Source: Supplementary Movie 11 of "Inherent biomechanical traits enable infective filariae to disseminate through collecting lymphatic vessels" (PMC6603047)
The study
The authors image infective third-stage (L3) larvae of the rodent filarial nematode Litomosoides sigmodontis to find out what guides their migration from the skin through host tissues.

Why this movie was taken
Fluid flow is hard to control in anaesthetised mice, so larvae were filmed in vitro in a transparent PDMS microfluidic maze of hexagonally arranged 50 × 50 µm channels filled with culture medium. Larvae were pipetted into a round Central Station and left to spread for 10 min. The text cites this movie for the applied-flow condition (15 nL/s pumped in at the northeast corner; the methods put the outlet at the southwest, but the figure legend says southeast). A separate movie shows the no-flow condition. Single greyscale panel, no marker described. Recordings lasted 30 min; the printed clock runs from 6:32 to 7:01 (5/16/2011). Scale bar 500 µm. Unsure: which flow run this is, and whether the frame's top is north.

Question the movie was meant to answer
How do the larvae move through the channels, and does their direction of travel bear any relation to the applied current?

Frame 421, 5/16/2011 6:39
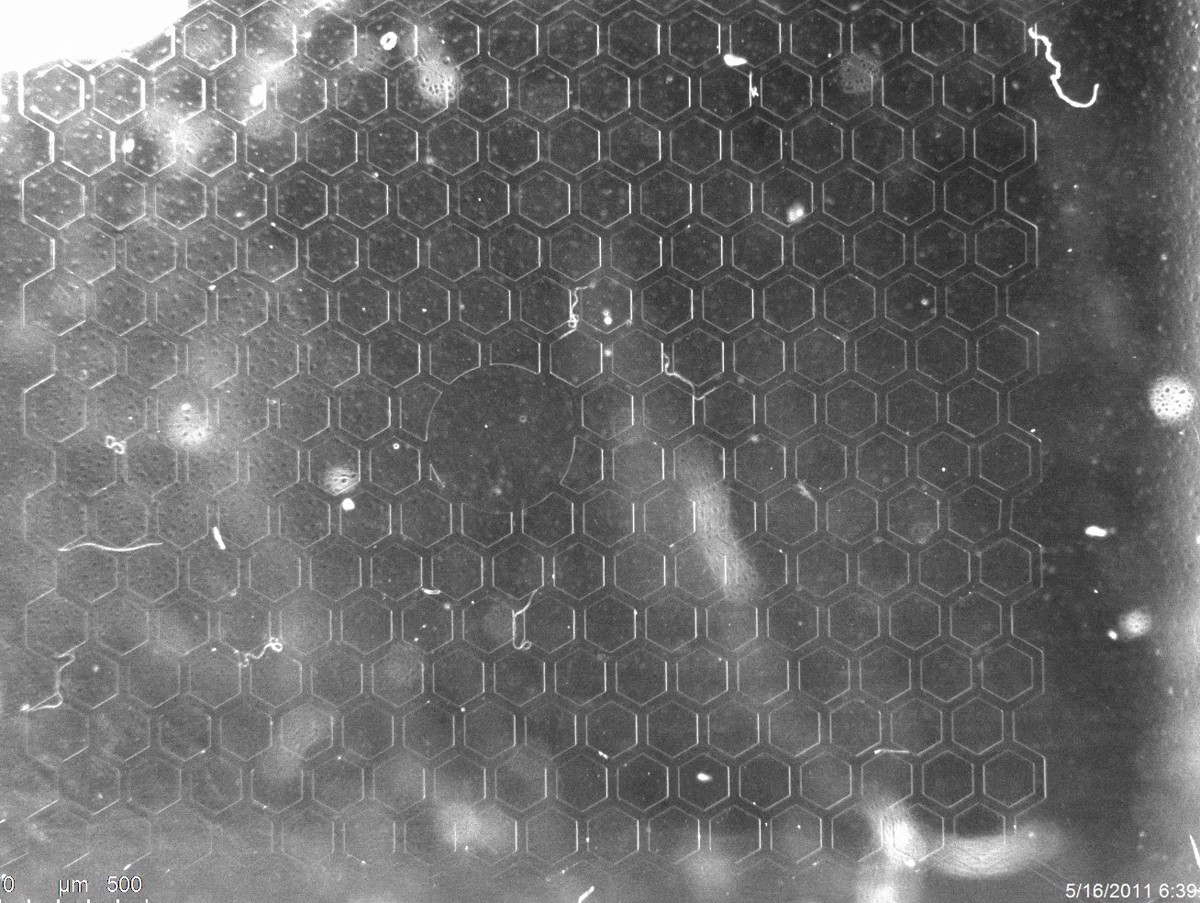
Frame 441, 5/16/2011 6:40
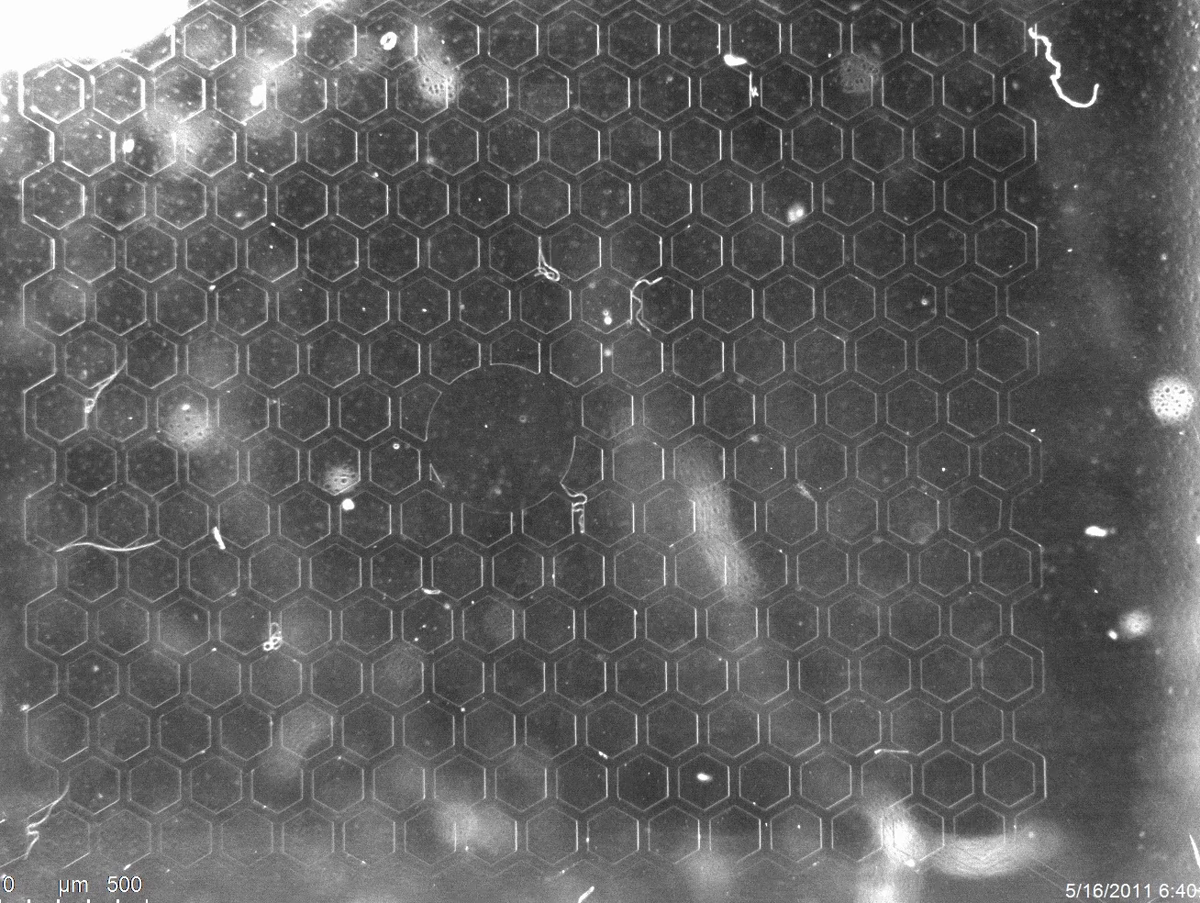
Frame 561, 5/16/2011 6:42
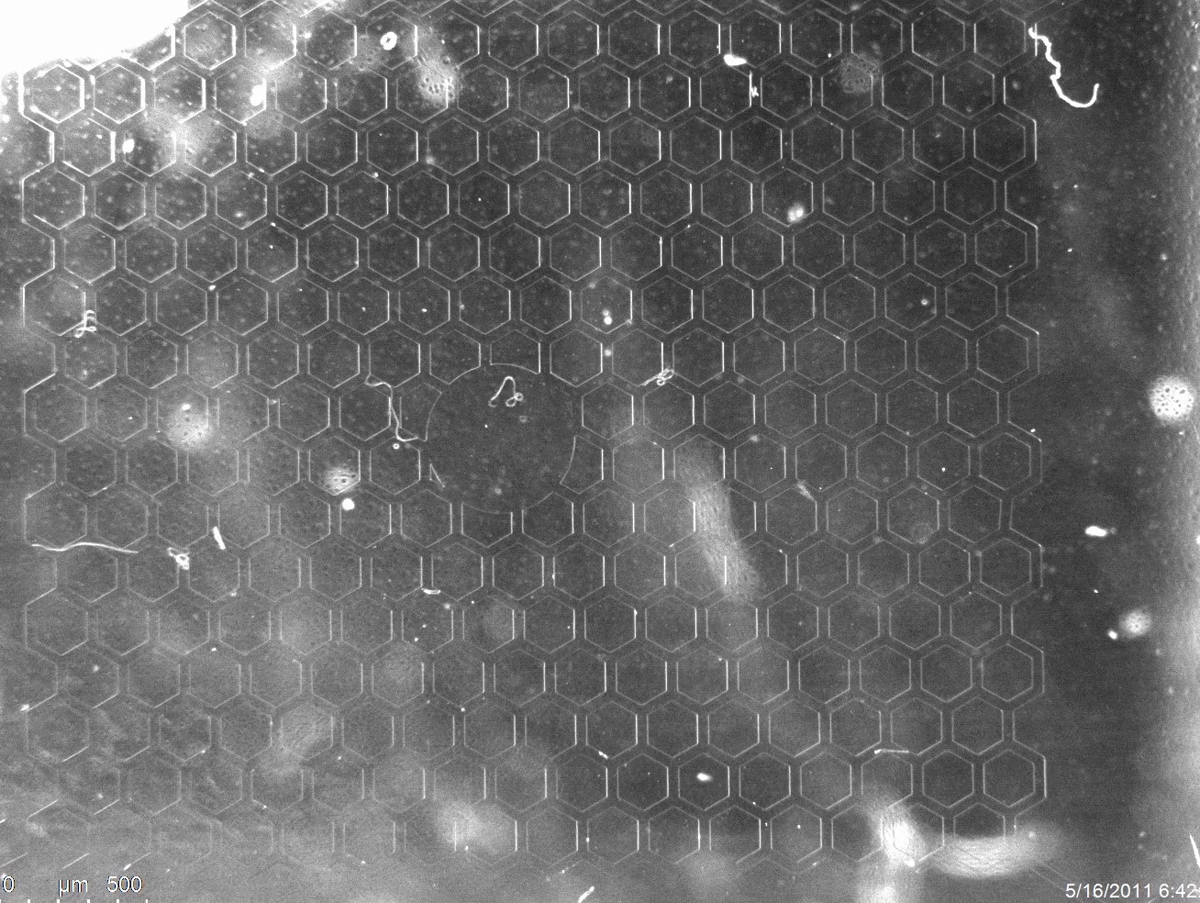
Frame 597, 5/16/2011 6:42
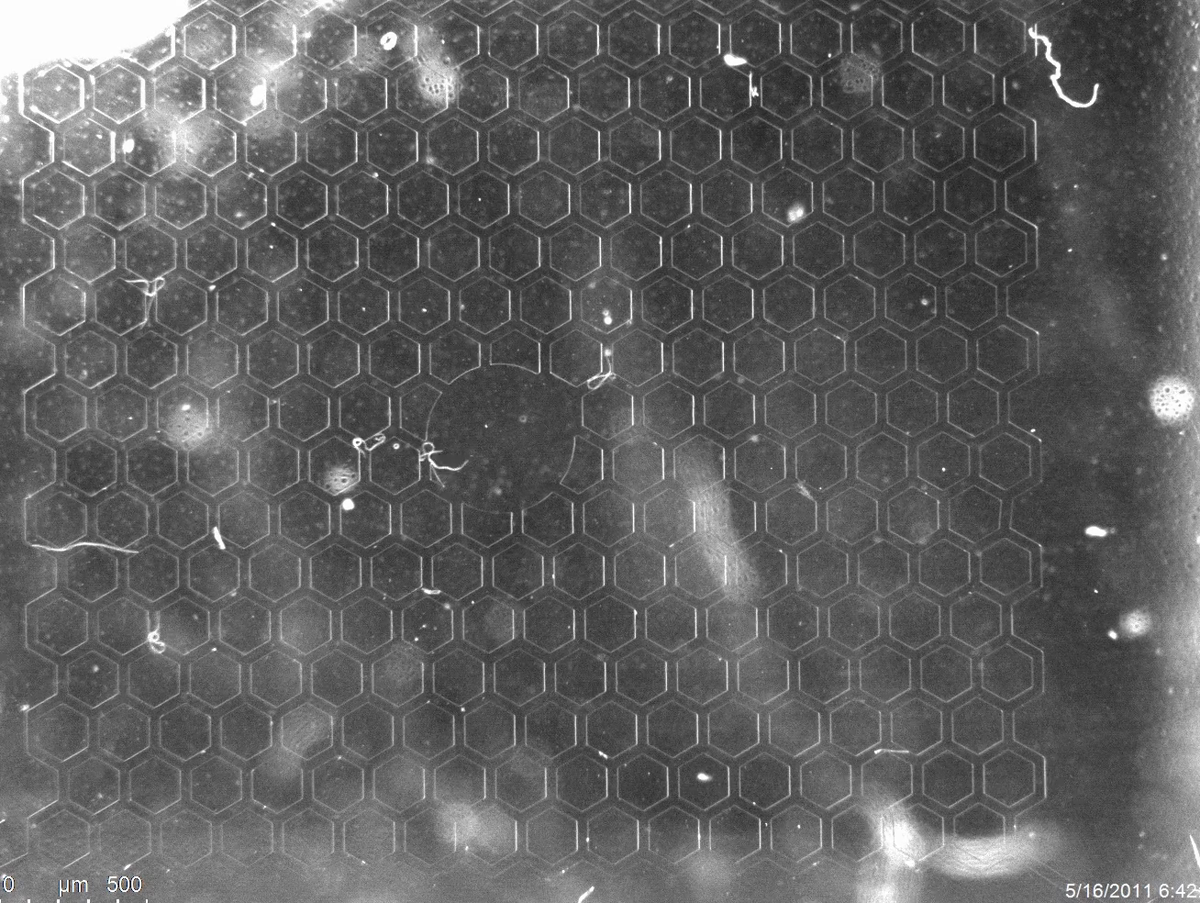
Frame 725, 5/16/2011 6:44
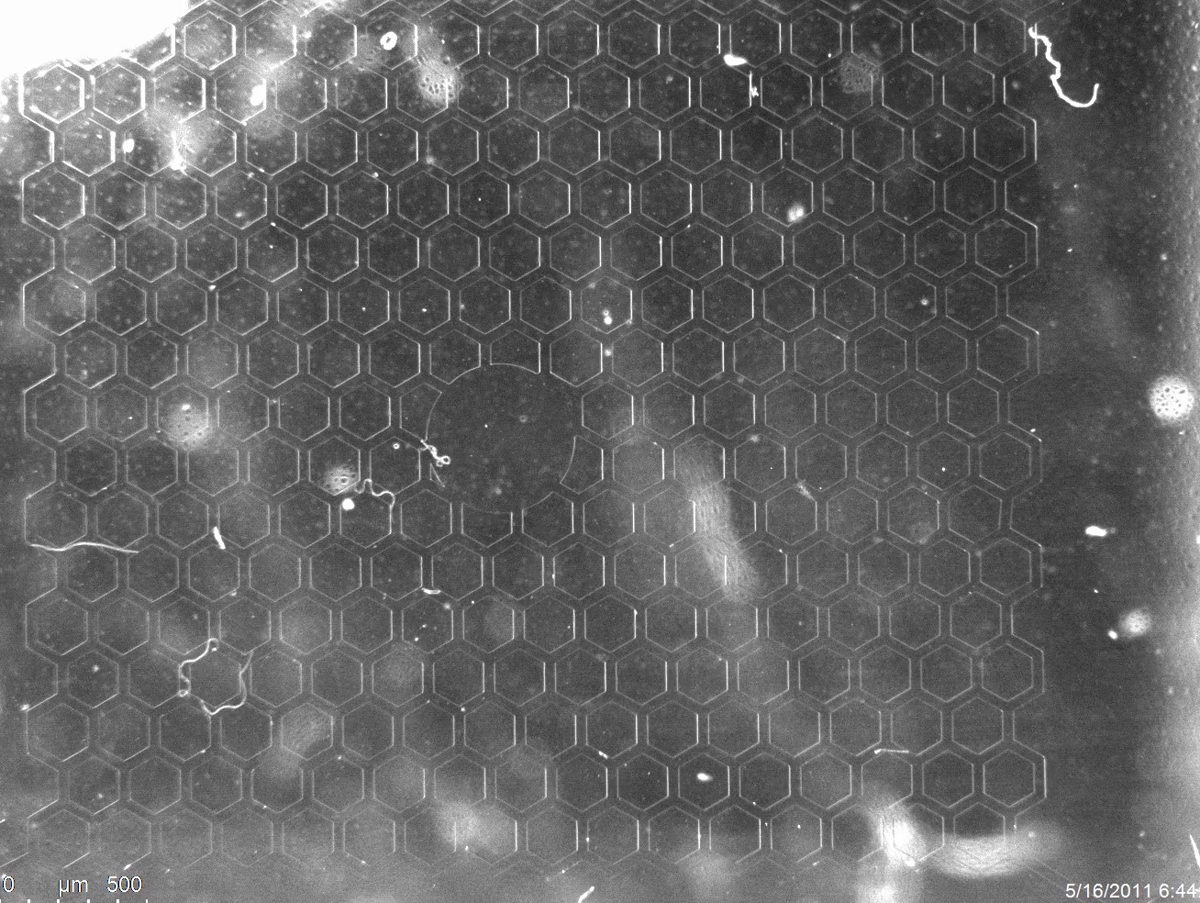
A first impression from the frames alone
The sawtooth glare in the lower-left corner may report fluid collecting at the outlet. The lower-left glare builds slowly over minutes, lights the nearby post walls from one side, then clears abruptly, twice with a field-wide flash (about 1123 and 1289). The notes treat this only as stray light. One unproven explanation is a drop growing at an outlet in that corner and being removed at intervals; at 15 nL/s a few minutes would deliver a few microlitres. If so, the glare would identify the outlet as lower left and help resolve the southwest/southeast conflict. Condensation is a strong alternative, because a droplet-like texture covers parts of the field in some early frames (147, 421).

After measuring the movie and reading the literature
Repeated fogging and clearing, not larval behaviour
The corner glare belongs to a haze, most likely moisture, that builds over large parts of the picture and is cleared ten times, apparently by hand, so it does not reliably show where or how fast fluid leaves the maze.

The cause is not recorded anywhere I could read, there is one flow movie, and my test of whether clearings moved a slow larva failed. What follows separates what is seen from what is inferred.

The lower-left glare is real but belongs to a larger cycle. There are ten clearings, at frames 151 to 1666, and nine have a field-wide flash. They are 135-237 frames apart, about 2.8 min on average. Bright hard-edged shapes enter during flashes, which looks like hand wiping; that is inference.

Two things brighten. A soft haze is centred on the left before four of ten clearings, and is strong at the right edge before five of ten. One lower-left outlet does not predict that change of side. A sharp corner patch is absent in the first five periods and present in the next five. It grows slowly in two, shrinks in two, and comes too late to judge in one. It starts 36 frames after clearing in three successive cycles, which favours steady filling, but 123 and 51 frames in the others. The frame clips it.

The droplet-like dots needed care. The same dots return after clearing (r 0.84-0.85 right, 0.53-0.67 left, null about 0), so I first took them for permanent specks. A further test went against that. On the left, flashes show the dots in five of five cases when haze was present or forming, but in none of four strong flashes once the left was clear. On the right they show in three of five hazed cases. The dots therefore come and go with the haze, as condensation re-forming at favoured sites would. A changed flash direction remains a loophole.

The no-flow maze movie shows no such cycle, only one local glare shift. That fits pumped fluid, but also a separate session with different lighting.

The outlet conflict needs no glare. Fig. 4a and 4b draw the outlet at lower left, and Methods and the movie description say southwest. "S-E" is probably a slip.

I conclude: moisture haze cleared by hand, about 70%; outlet liquid, mainly for the corner patch, about 20%. The nearest paper opened, PMC9522807, reports evaporation at open chip ports but no haze. Nothing biological is left as new. Flash frames should be dropped from tracking, and the authors could be asked whether the flow chip was touched every few minutes while the static chip was not.

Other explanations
(a) Pumped medium collecting as a drop or film at the lower-left outlet and being removed: about 20%, mainly for the sharp patch. For: the paper puts the outlet there; no cycle without flow (1 of 1 movie); 15 nL/s x 168 s = 2.5 uL (arithmetic); onset 36 frames in 3 successive cycles; slow growth in 2 of 5. Against: no patch in the first 5 periods, shrinkage in 2 of 5, onset of 123 frames in one, haze strongest on the far side in 5 of 10. The clipped view makes the size test weak.

(b) Lamp, reflector or object moved, without moisture: about 8%. For: one-sided post lighting at 943; Movie 12 glare shift. Against: slow regrowth after clearing.

(c) Automatic exposure or compression: about 2%. Against: separate regions rise independently.

(d) Permanent specks only revealed by back-light, as an account of the dots: possible but disfavoured by the 4 of 4 strong flashes that did not reveal them on the haze-free left.

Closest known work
Nearest opened: PMC9522807 (VersaLive, by keyword). Same: moisture loss from open ports of a microfluidic chip is a known nuisance, prevented there with oil. Different: no fogging or image haze is shown. PMC6603047 (source, opened): gives the outlet, nothing found on glare. PMC10007079 (not opened, listing only): dew changes light in a waveguide; same optical principle, different device. PMC6978462 (not opened, listing only): L. sigmodontis larvae, not imaging haze. Left as new: only the count and course of an undocumented imaging disturbance in this movie. No claim about biology. Seven title/abstract searches are too few to exclude a close match.

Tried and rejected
My earlier reading that the dots are permanent specks was withdrawn: flash frames did not reveal them on the haze-free left in 4 of 4 strong flashes. A first pattern test was dropped because maze walls dominated it and its width measure saturated. Dot contrast per unit haze gave no clear test of growth: it rose in one right cycle (0.016 to 0.035), fell then rose in the other, and fell or stayed flat on the left. Patch area as drop growth: 2 of 5 grow, 2 of 5 shrink. Half-rise times show no clean outward spread from the corner. Slow-larva steps: failed tracking, no conclusion. No-flow absence does not prove pump origin, because framing and lighting differ. A check failed for memory; rerun as a check.

